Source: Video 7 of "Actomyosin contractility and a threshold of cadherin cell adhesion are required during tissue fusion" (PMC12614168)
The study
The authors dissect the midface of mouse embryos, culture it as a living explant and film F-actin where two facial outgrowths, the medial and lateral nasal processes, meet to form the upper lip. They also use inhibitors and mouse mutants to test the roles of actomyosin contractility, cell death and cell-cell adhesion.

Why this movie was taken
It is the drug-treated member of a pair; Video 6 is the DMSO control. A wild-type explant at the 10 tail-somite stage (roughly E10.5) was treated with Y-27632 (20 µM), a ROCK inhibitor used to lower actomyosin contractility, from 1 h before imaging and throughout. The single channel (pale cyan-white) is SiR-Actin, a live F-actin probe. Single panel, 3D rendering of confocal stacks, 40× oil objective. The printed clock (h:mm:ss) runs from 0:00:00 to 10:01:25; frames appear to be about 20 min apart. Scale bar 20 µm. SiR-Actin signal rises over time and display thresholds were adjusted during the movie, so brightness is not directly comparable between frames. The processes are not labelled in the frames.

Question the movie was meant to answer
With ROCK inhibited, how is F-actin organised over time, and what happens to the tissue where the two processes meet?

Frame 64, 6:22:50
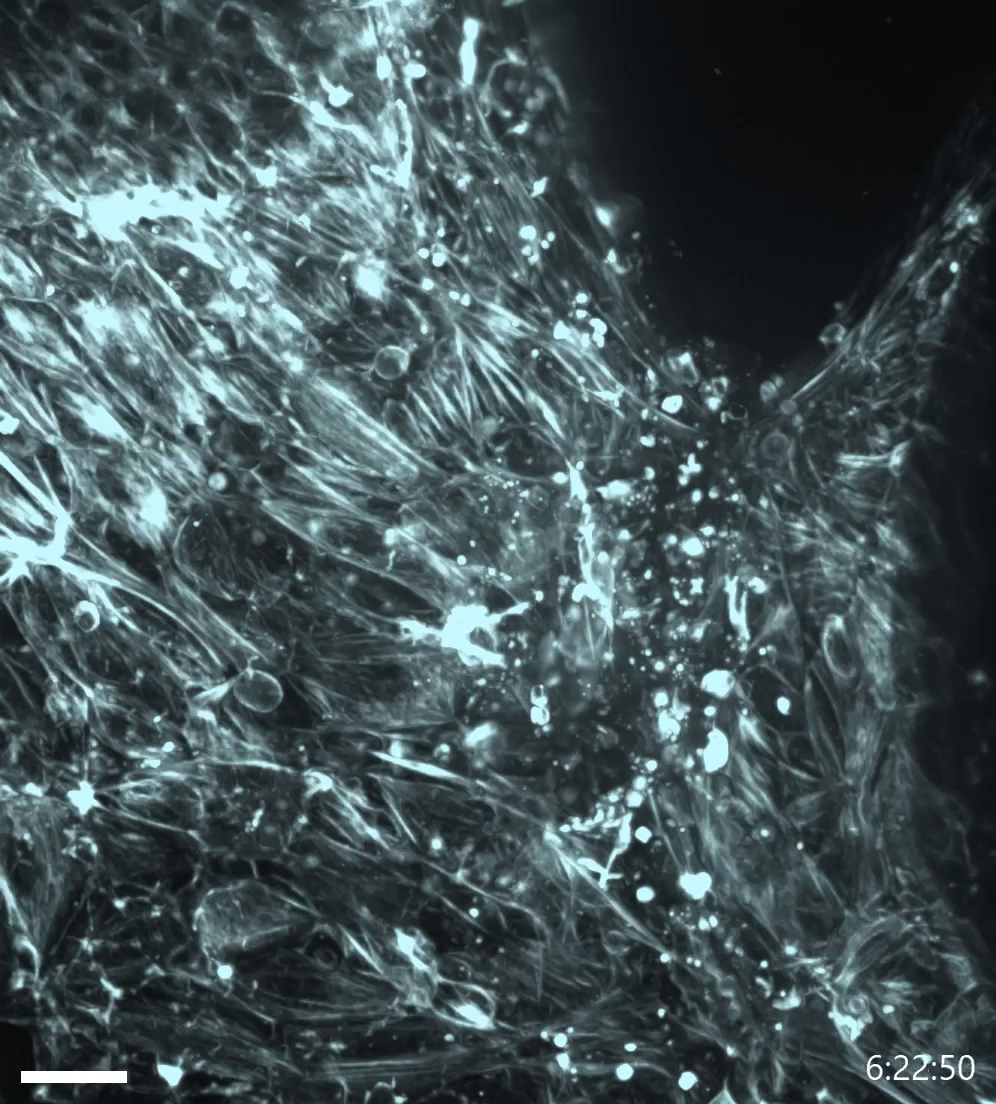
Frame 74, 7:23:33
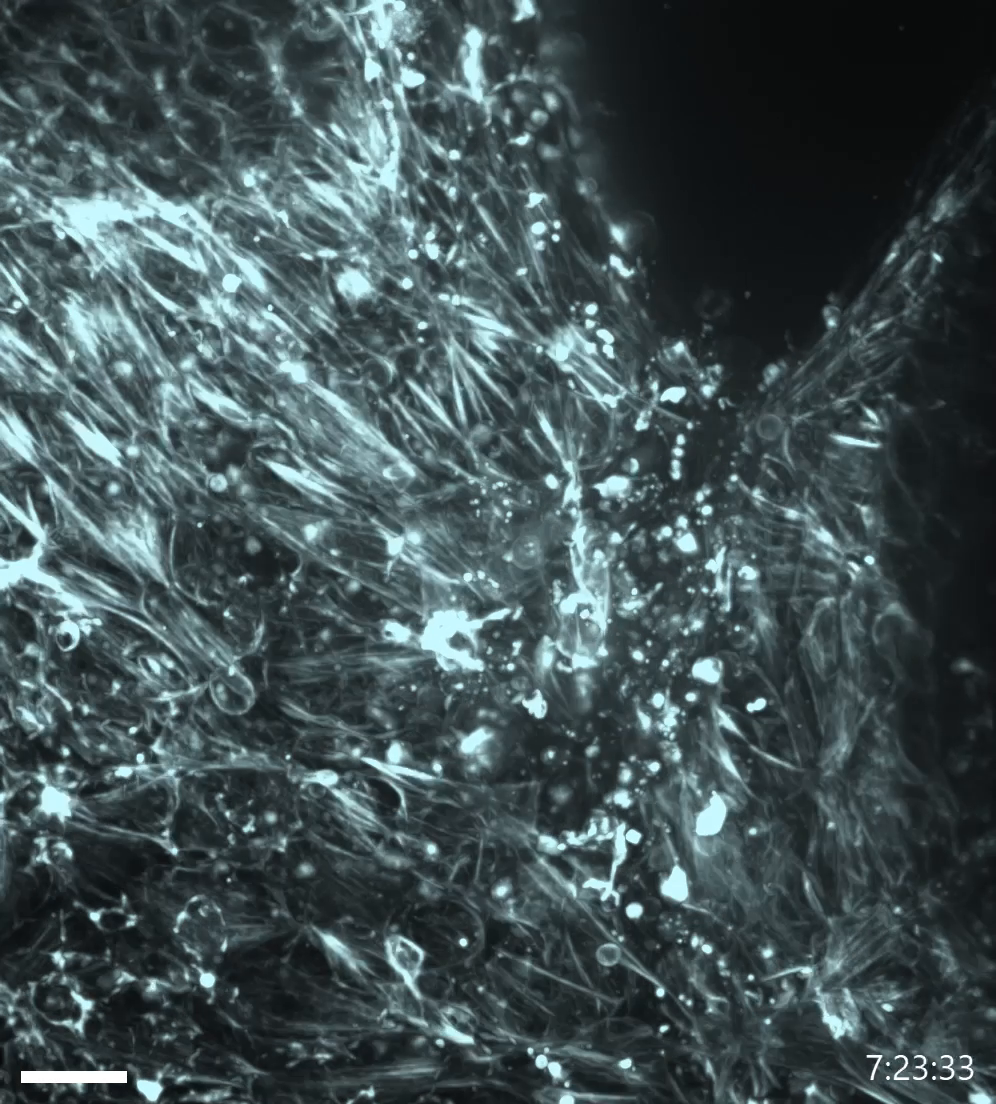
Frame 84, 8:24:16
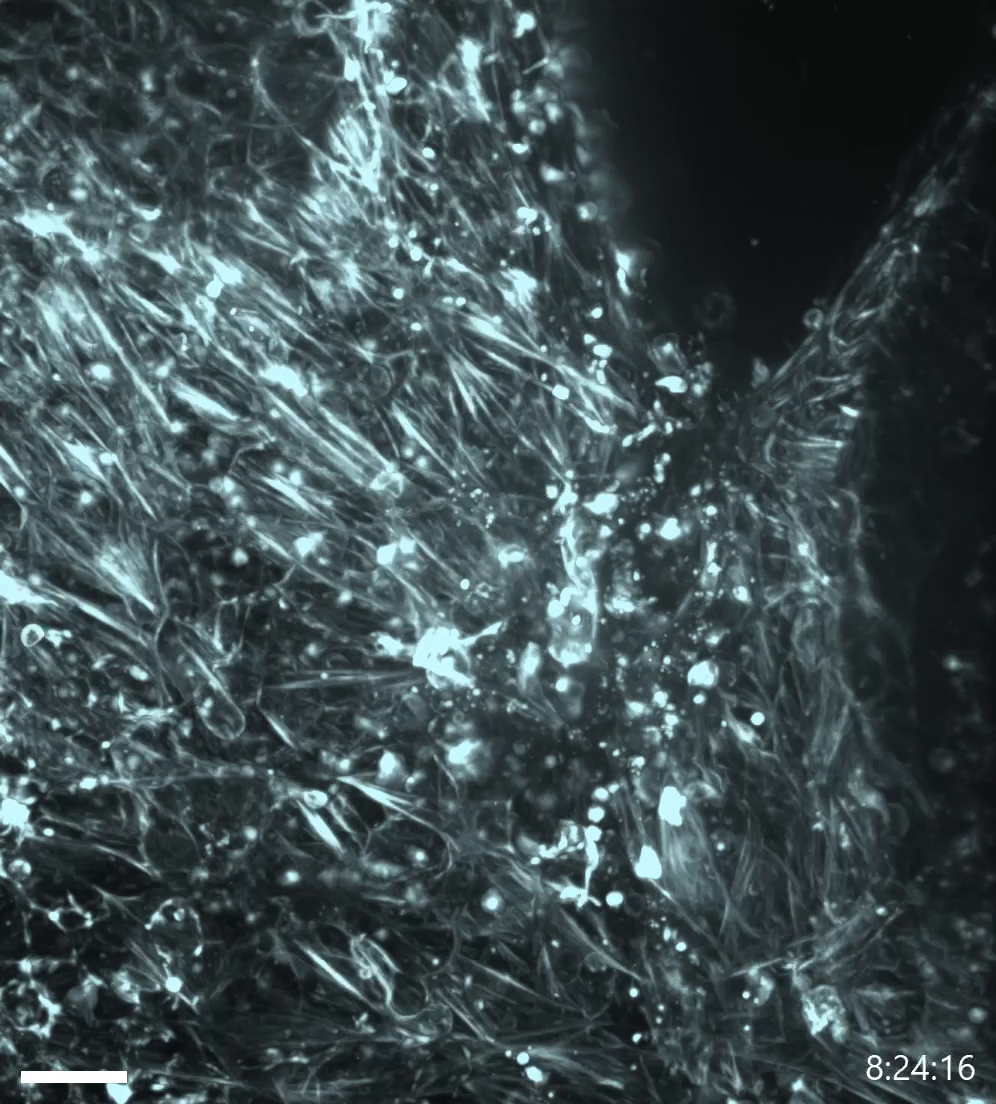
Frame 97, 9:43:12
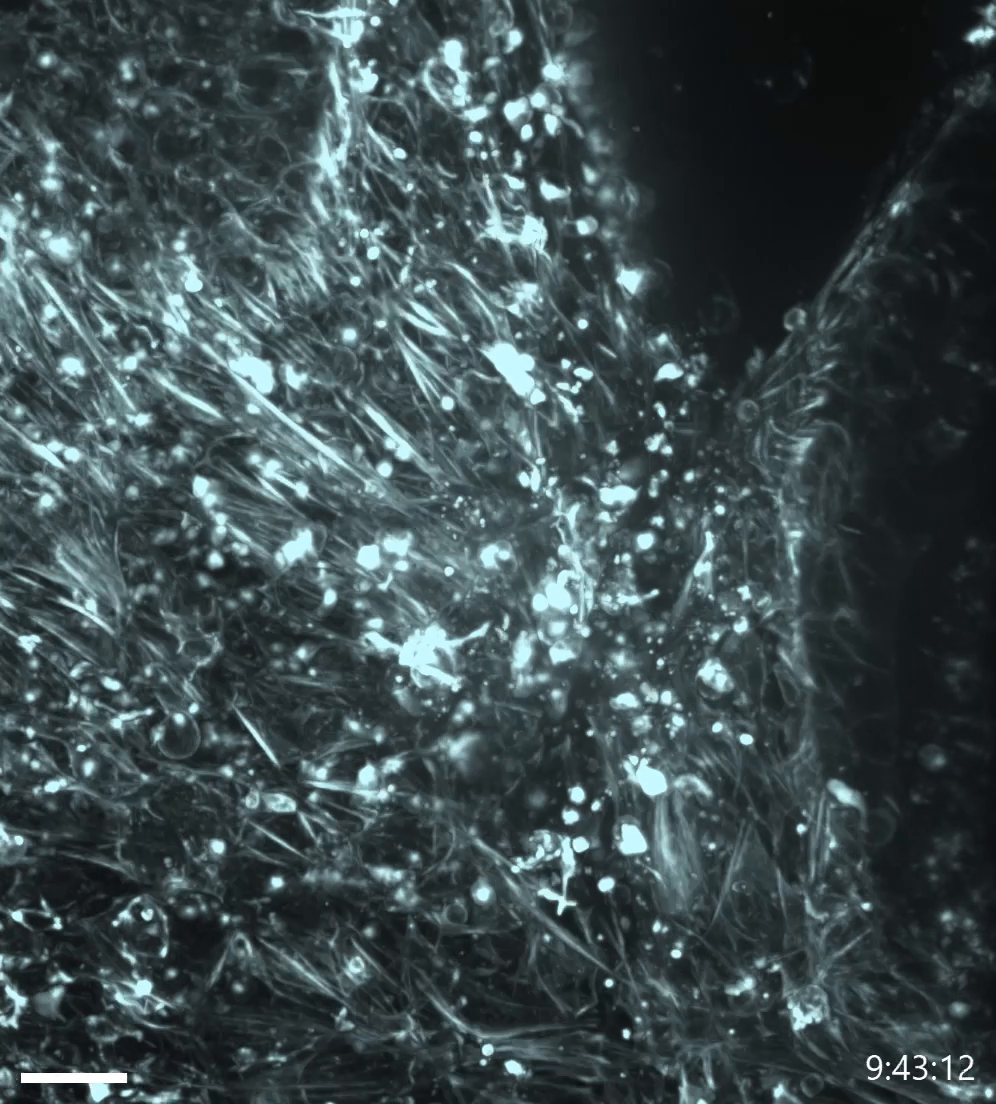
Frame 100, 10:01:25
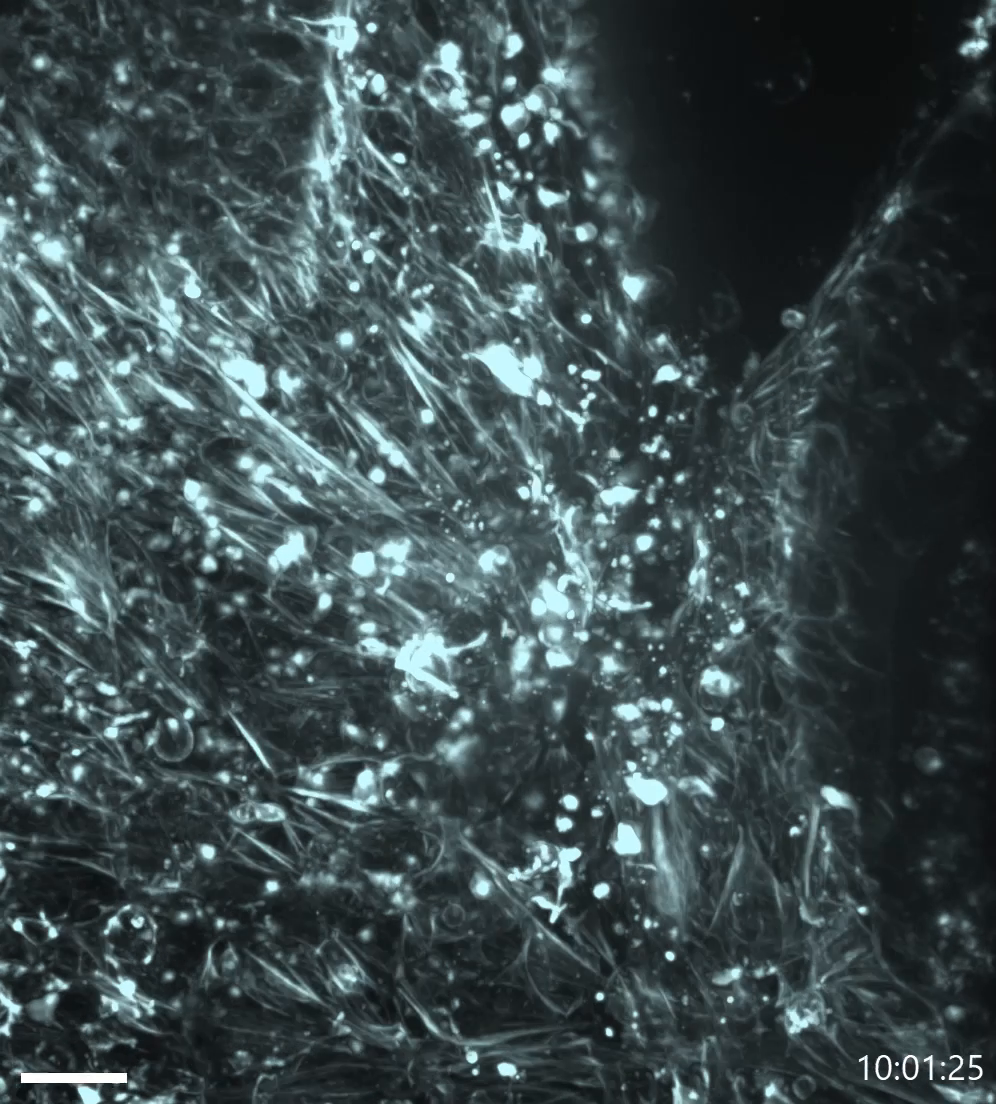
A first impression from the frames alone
A rounded bright body seems to mature in place from an actin focus at bundle ends, rather than arriving as debris. Seen: around 5:40-6:00 bundles end on a small diffuse patch. Sheet to sheet the patch stays in nearly the same relation to the star-shaped body, sharpens into an angular focus by about 7:40, and is a compact body roughly 5-6 µm across by 8:24-10:01. Similar bodies then lie in a loose row at about the same level. The notes attribute late bodies mainly to shedding or gathered debris, and one clump at the notch did look mobile. This one looks locally generated. Inference: without ROCK, unanchored bundles may collapse into actin clumps, or single cells may condense where their bundles end. If so, late body counts mix actin collapse with cell death. Object identity is matched by position between sampled frames, not tracked in every frame.

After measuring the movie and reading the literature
Bright actin lumps brighten in place
In one drug-treated mouse embryo face explant, 24 of 45 late bright actin lumps brightened roughly where they sat instead of visibly drifting in, but they did not favour the ends of actin bundles and one similar lump formed in the untreated control, so there is no evidence that the drug makes bundles collapse into lumps.

First, what is missing or went against the idea. The movie has one actin channel and collapsed depth, so cell death, probe aggregation and deeper position cannot be told apart. The proposed link to bundle ends was tested and failed: of 24 bodies that appear in place, 6 start within 3 µm of a detected bundle end, against 46% of random positions.

What holds is narrower. The body chosen by the first reader was followed through all real acquisitions, about 20 min apart. Nothing distinct is there until about 4:45. Faint beads appear around 5:05-5:20, and the body reaches 5-6 µm by about 8:00. No step departs from local tissue flow by more than 1.2 µm, while a synthetic drifter was flagged. It does lag the sheet by about 4 µm over 4.6 h, and display saturation from f67 means part of its growth may be brightening. The beads lie 3-5 µm beside the diffuse bundle-end patch; bundles point at the body only later.

In the same movie 24 of 45 late bodies qualify as in place, 7 were already present and 14 are unclear. Ordinary texture passes in 24 of 161 cases. Bodies ride with the sheet (mean slip 0.8 µm in 3 h, n=22). Their number rises while display brightness falls.

In the DMSO movie one body condenses locally: a rounded outline by a cell border gains a bright rim, fills to a solid lump and later carries a blister. During its main growth (f28-f38) it stays within 4.8 px of flow, but earlier and later steps reach 13-19 px. Only 5 of 37 DMSO late bodies pass the rule, no more than texture, so no rate comparison is made. Still, one such body with ROCK active is enough to show that ROCK inhibition is not required.

For body A, local rounding or death is the leading account, at about 40%. The source paper shows rounded F-actin-rich cells, some caspase-positive, here in adhesion mutants, and its stills of this pair show late bodies without comment. Close behind is a deeper object becoming visible: many of the 24 are soft spots that brighten at similar size, and an enclosing outline is clear in only one. Probe-driven aggregation is also serious, because SiR-Actin is jasplakinolide-based, used at 0.5 µM.

The useful remainder is a caution: late bright bodies here should not all be counted as shed debris or as dead cells without z-stacks and a nuclear or caspase marker.

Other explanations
1. Deeper cells, corpses or phagocytes becoming visible as the probe penetrates or focus shifts: about 30% for A, and at least as likely as condensation for the soft-edged bodies of the class. For: many of the 24 brighten and sharpen at similar size, lie off the bundles, and A lags the sheet by about 4 µm. Against: A turns from two beads into one angular body; mean slip of the class is small. Test needed: z-stacks.

2. Aggregates driven by the probe: about 20%. SiR-Actin is jasplakinolide-based, used at 0.5 µM. Jasplakinolide yields disorganised F-actin aggregates; 240-250 nM SiR-Actin malformed chick embryos, 50 nM did not. Against: E's rounding outline. The FastAct_X control is stills only. Test needed: a non-jasplakinolide reporter for 10 h.

3. ROCK-specific collapse of bundles (first reader): about 4%. For: bundles point at A at f71-f81. Against: A's beads start beside the end, births are not near bundle ends (6/24, random 46%), and E forms with ROCK active.

4. Debris drifting in: about 3% for A; possible for the 14 unclear bodies. Remainder (about 3%): other.

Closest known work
Nearest: PMC12614168 (source; passages and Fig. 8 opened). Same: rounded F-actin-rich cells at this site, some caspase-positive. Different: static images of mutants or calyculin treatment. Left as new: only the tracked in-place brightening of bodies in the Y-27632 movie and one condensing body in DMSO.

PMC4388528 (passages opened): palate fusion, extrusion-like events with actin rosettes, reduced by blebbistatin; Y27632 blocks fusion. Here no clear rosette is seen and bodies stay with the sheet.

PMC5552318 (passages opened): jasplakinolide rounds sparse cells, and cites disorganised F-actin aggregates; cultured cells.

PMC8303455 (passages opened): SiR-Actin overdose malforms chick embryos; no actin bodies in passages read.

PMC9188751 (abstract opening only): apoptosis and extrusion in palate fusion, lost without BAX/BAK.

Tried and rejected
Raw-position matching to the star-shaped body: its centroid wobbles, so optical flow was used. Display gain as the cause of rising counts: rejected. Bundle-end origin: tested and came out against. A separate layer shown by coherent slip: not shown for the drug movie (0.8 µm in 3 h), though A alone lags 4 µm; DMSO bodies slip -9.8 px (1.8 µm), n=14. Drug-versus-control difference in in-place rate (24/45 against 5/37): not claimed, because there is one movie per arm, different fields, 15% texture false positives, and DMSO births before f41 count as old. DMSO body F as a second case: rejected, raw steps up to 21 px. Right-hand row neighbour: not trackable before f81.

